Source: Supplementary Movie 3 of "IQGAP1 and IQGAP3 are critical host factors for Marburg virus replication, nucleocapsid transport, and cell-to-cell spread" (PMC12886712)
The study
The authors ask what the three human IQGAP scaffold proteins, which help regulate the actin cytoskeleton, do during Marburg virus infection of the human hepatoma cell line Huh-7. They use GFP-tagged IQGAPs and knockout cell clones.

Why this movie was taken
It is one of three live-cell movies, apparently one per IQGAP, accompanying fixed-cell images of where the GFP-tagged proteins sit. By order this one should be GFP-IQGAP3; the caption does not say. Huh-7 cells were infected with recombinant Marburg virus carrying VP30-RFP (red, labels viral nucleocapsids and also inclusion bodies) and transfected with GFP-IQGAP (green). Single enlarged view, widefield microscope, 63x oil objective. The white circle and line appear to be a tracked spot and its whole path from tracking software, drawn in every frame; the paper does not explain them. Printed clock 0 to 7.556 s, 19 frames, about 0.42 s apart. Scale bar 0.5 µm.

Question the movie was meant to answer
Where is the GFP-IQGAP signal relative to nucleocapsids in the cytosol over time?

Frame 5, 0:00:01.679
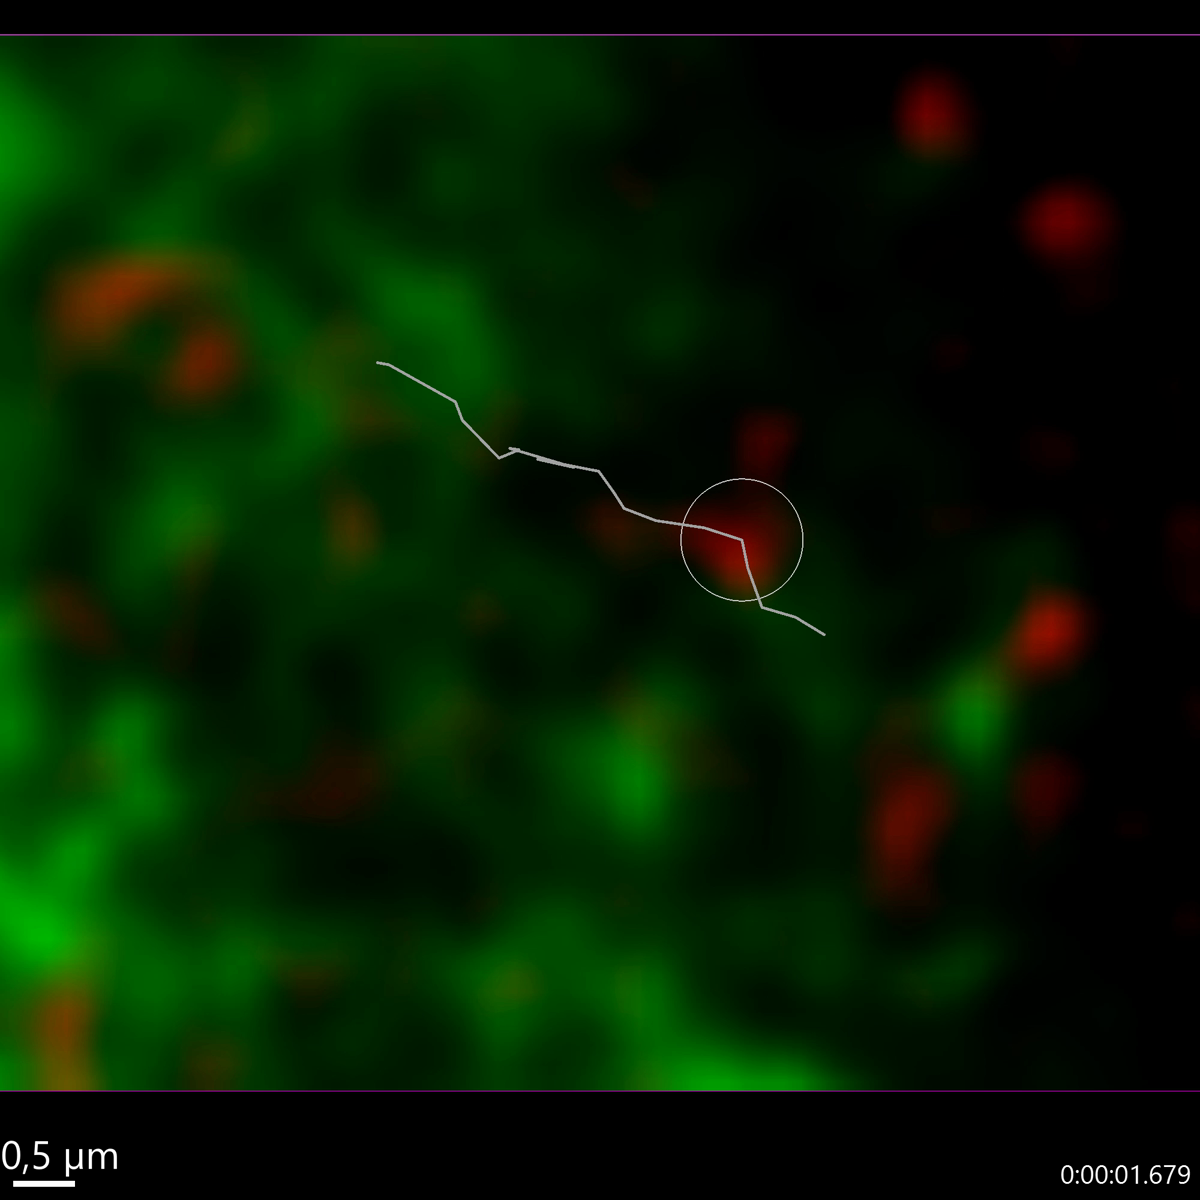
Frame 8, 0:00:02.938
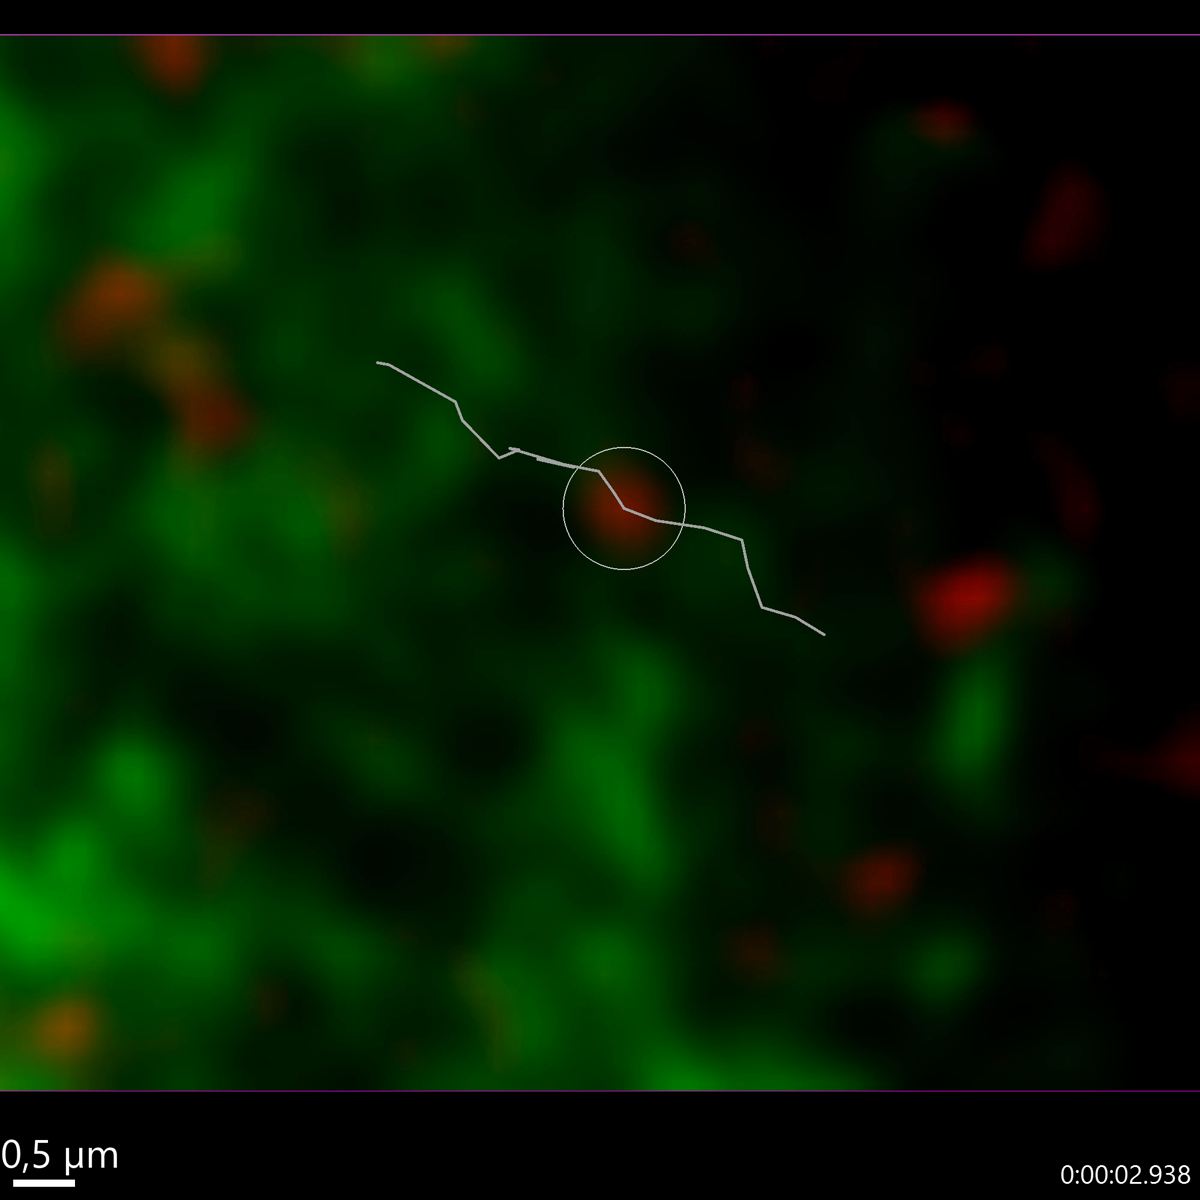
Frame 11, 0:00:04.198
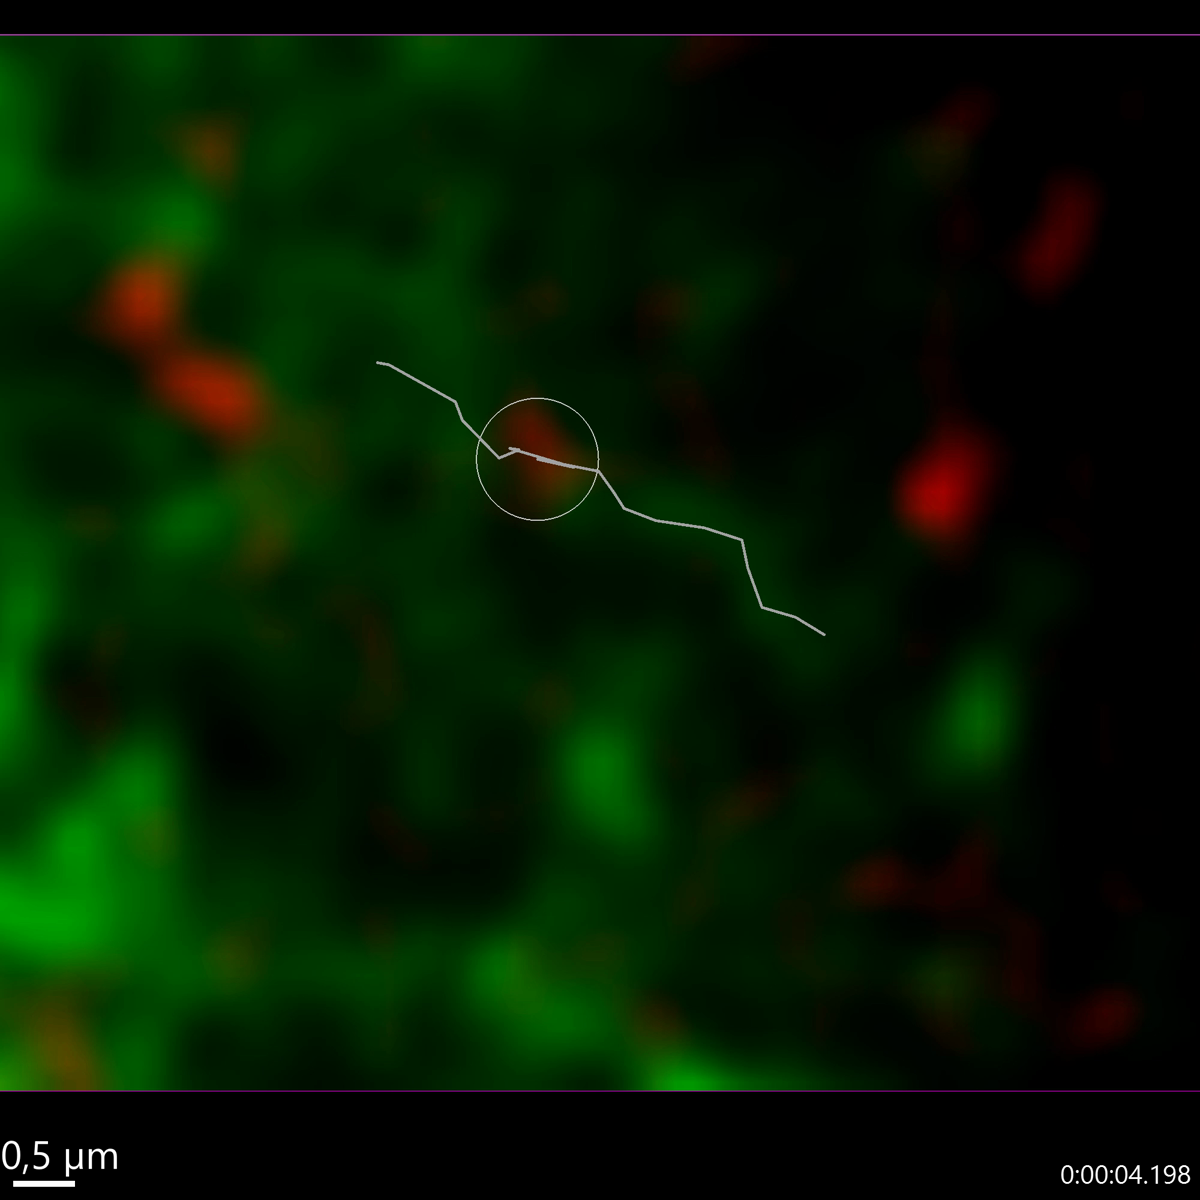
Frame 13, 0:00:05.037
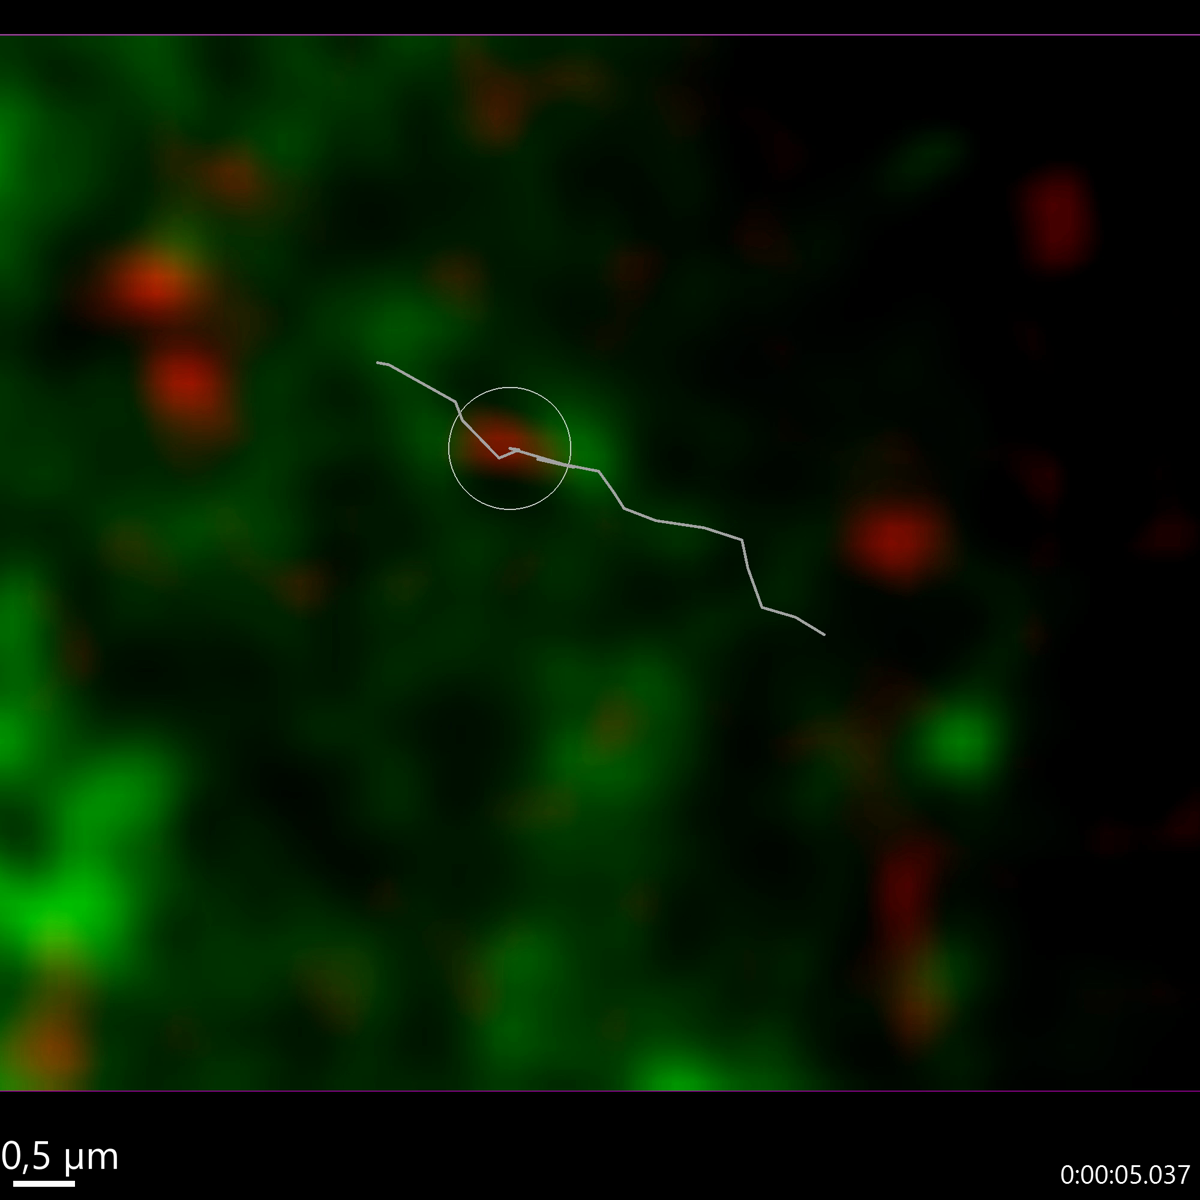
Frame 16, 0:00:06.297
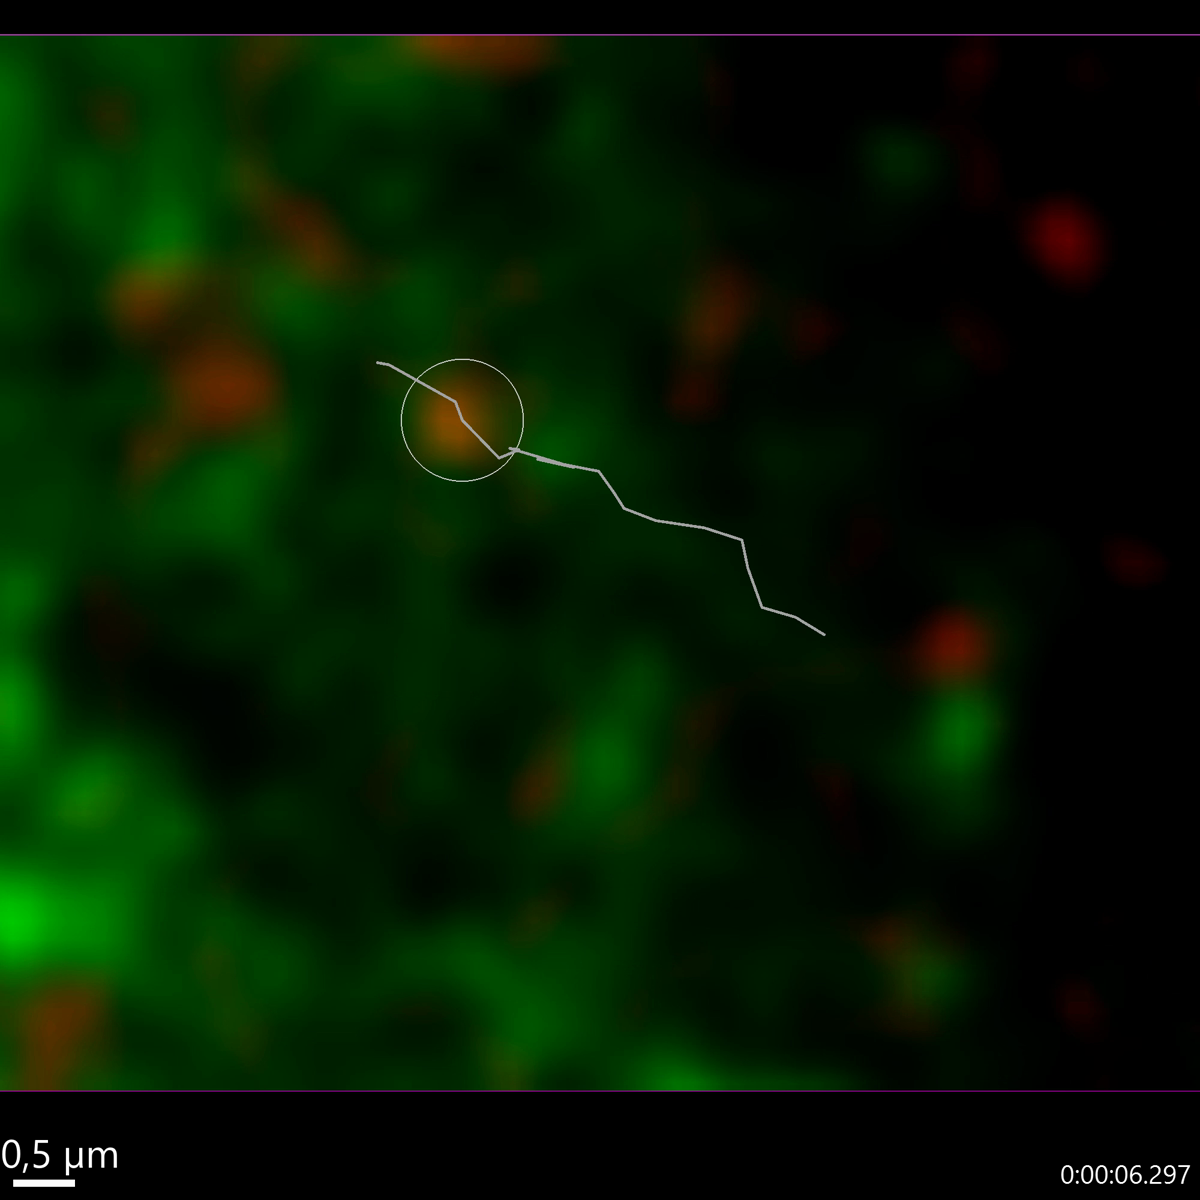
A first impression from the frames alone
GFP-IQGAP comes up behind the moving nucleocapsid as a trail that advances with it. Frames show: GFP-IQGAP is low on the path before the nucleocapsid passes. It rises afterwards, weakly from about frames 5-8, as a band following the bends by frame 11, and as a bright patch from frames 12-13, while the oldest stretch fades. Known: IQGAPs bind actin, and IQGAP1 has been reported as a comet-like trail behind Marburg nucleocapsids (PMC4199773). Inference: if this is IQGAP3, a second family member marks the rear of transported nucleocapsids, probably on short-lived tail actin. Actin is unlabelled, only one track is shown, and the first micrometre is weak evidence.

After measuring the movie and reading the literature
GFP-IQGAP trail behind moving Marburg nucleocapsid: already reported
In the one virus particle the authors tracked in this movie, a green IQGAP trail really does form behind it, but showing this was the purpose of the movie and the paper says so.

Three tests the explanation needs could not be run: free GFP as a control, actin and IQGAP imaged together, and more than one authors' track per isoform. In the same movie, three other red spots that wandered more than 1 um show no trail (0 of 3), though they made no long directed run and are less surely linked. So the claim is about the tracked nucleocapsids, not about nucleocapsids in general.

Marburg nucleocapsids are pushed through the cytosol by actin that polymerises at one end. The question was whether GFP-IQGAP in Supplementary Movie 3 really trails the moving particle, and whether that is news.

For the one tracked particle it does. I recovered its positions from the drawn circle, masked the overlay and measured green along the path. Before passage GFP is flat at about 27 grey levels; at passage 30; three frames (1.3 s) later 51; after ten frames 31 again. All 15 path points tested rise, the earliest least. One of 1,500 shifted path copies and none of 1,500 rotated copies gave as large a rise, and running the frames backwards gave none. Each half of the movie passes alone, and so does my own linking of the red spot. The kymograph shows signal laid down in place, in patches, which then fades.

The same measurement succeeds in both sister movies, so in 3 of 3 tracked particles. The green half-maximum lies 0.45-0.66 um behind the centre at mean speeds of 0.17-0.71 um/s. Labelled actin behaves alike in 3 of 3 tracks of movies 4 and 5, with half-maximum at about 0.40-0.56 um. This speaks against exposure order (a delay below one frame) and bleed-through (green on top of red). It fits a protein joining the actin tail at the rear pole of a particle about 1 um long. That mechanism is inferred, not seen, and the isoform rests on the order of the movies.

None of the observation is new. The Results say that contrail-like GFP structures of all three IQGAPs form at the rear of moving nucleocapsids, citing movies 1, 2 and 3; the Discussion repeats it, and Fig. 1D-F shows fixed cells. The other figures opened (Fig. 4, S1, S3 and the filopodia figure) do not measure the trail. IQGAP1 comet tails were published in 2014. The first reader's inference is the paper's own claim.

What remains is a measured profile with path controls, a modest check. The trail should not be read as the motor: the authors report that actin tails form without any IQGAP.

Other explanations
1) Chance alignment with patchy GFP: at most 1 of 1,500 path copies, both halves pass, reversal fails; about 1 %, apart from the authors' choice of track. 2) Red and green exposures taken one after the other: at most one frame, but the peak is 3 frames late and lasts about 8; under 2 %. 3) Bleed-through of VP30-RFP: green would peak with red; it does not; under 1 %. 4) Bulk cytosol, membrane or thickness filling the wake: not excluded without free GFP, which no movie shows; narrow, bent, persistent shape argues against; about 7 %. 5) Running along a pre-existing fibre: GFP is not raised ahead; about 3 %. 6) Binding to an existing tail after a fixed delay and not at the rear pole: disfavoured by similar onset distance at different speeds, but n = 3 with different constructs, and movie 1 frames are 3.3 s apart; about 25 %.

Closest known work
PMC12886712 (source, opened): same movie, same conclusion, all three isoforms; no measured profile in the passages and figures seen. PMC4199773 (opened): IQGAP1-YFP 'like comet tails at the rear end of the rocketing nucleocapsids' (movie S4), same virus and cell line, IQGAP1 only. Left as new: only the measured profile and its offset. PMC7407605 and PMC6923871 (not opened, search openings only): filovirus nucleocapsid-like structures and actin-dependent transport; no IQGAP in the openings seen. Searches for IQGAP3 in pathogen tails or IQGAP2/3 in nucleocapsid transport returned only the source on topic.

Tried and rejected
Chance, exposure order, bleed-through and a pre-existing fibre were tested and not supported. Against my reading: no trail behind 0 of 3 other wandering red spots in movie 3; 1 of 1,500 shifted copies equalled the track. Movie 2's trail is longer (about 90 % of maximum 2.5 um behind), but expression, interval and display differ, so no isoform claim. Circle fits in movie 2 failed where the line hides the ring; those frames were left out. The ring fit of a check gave wrong centres and was replaced by the template fit of a check. Movie 5 has a faint particle and high actin background. A GFP-only control could not be run.

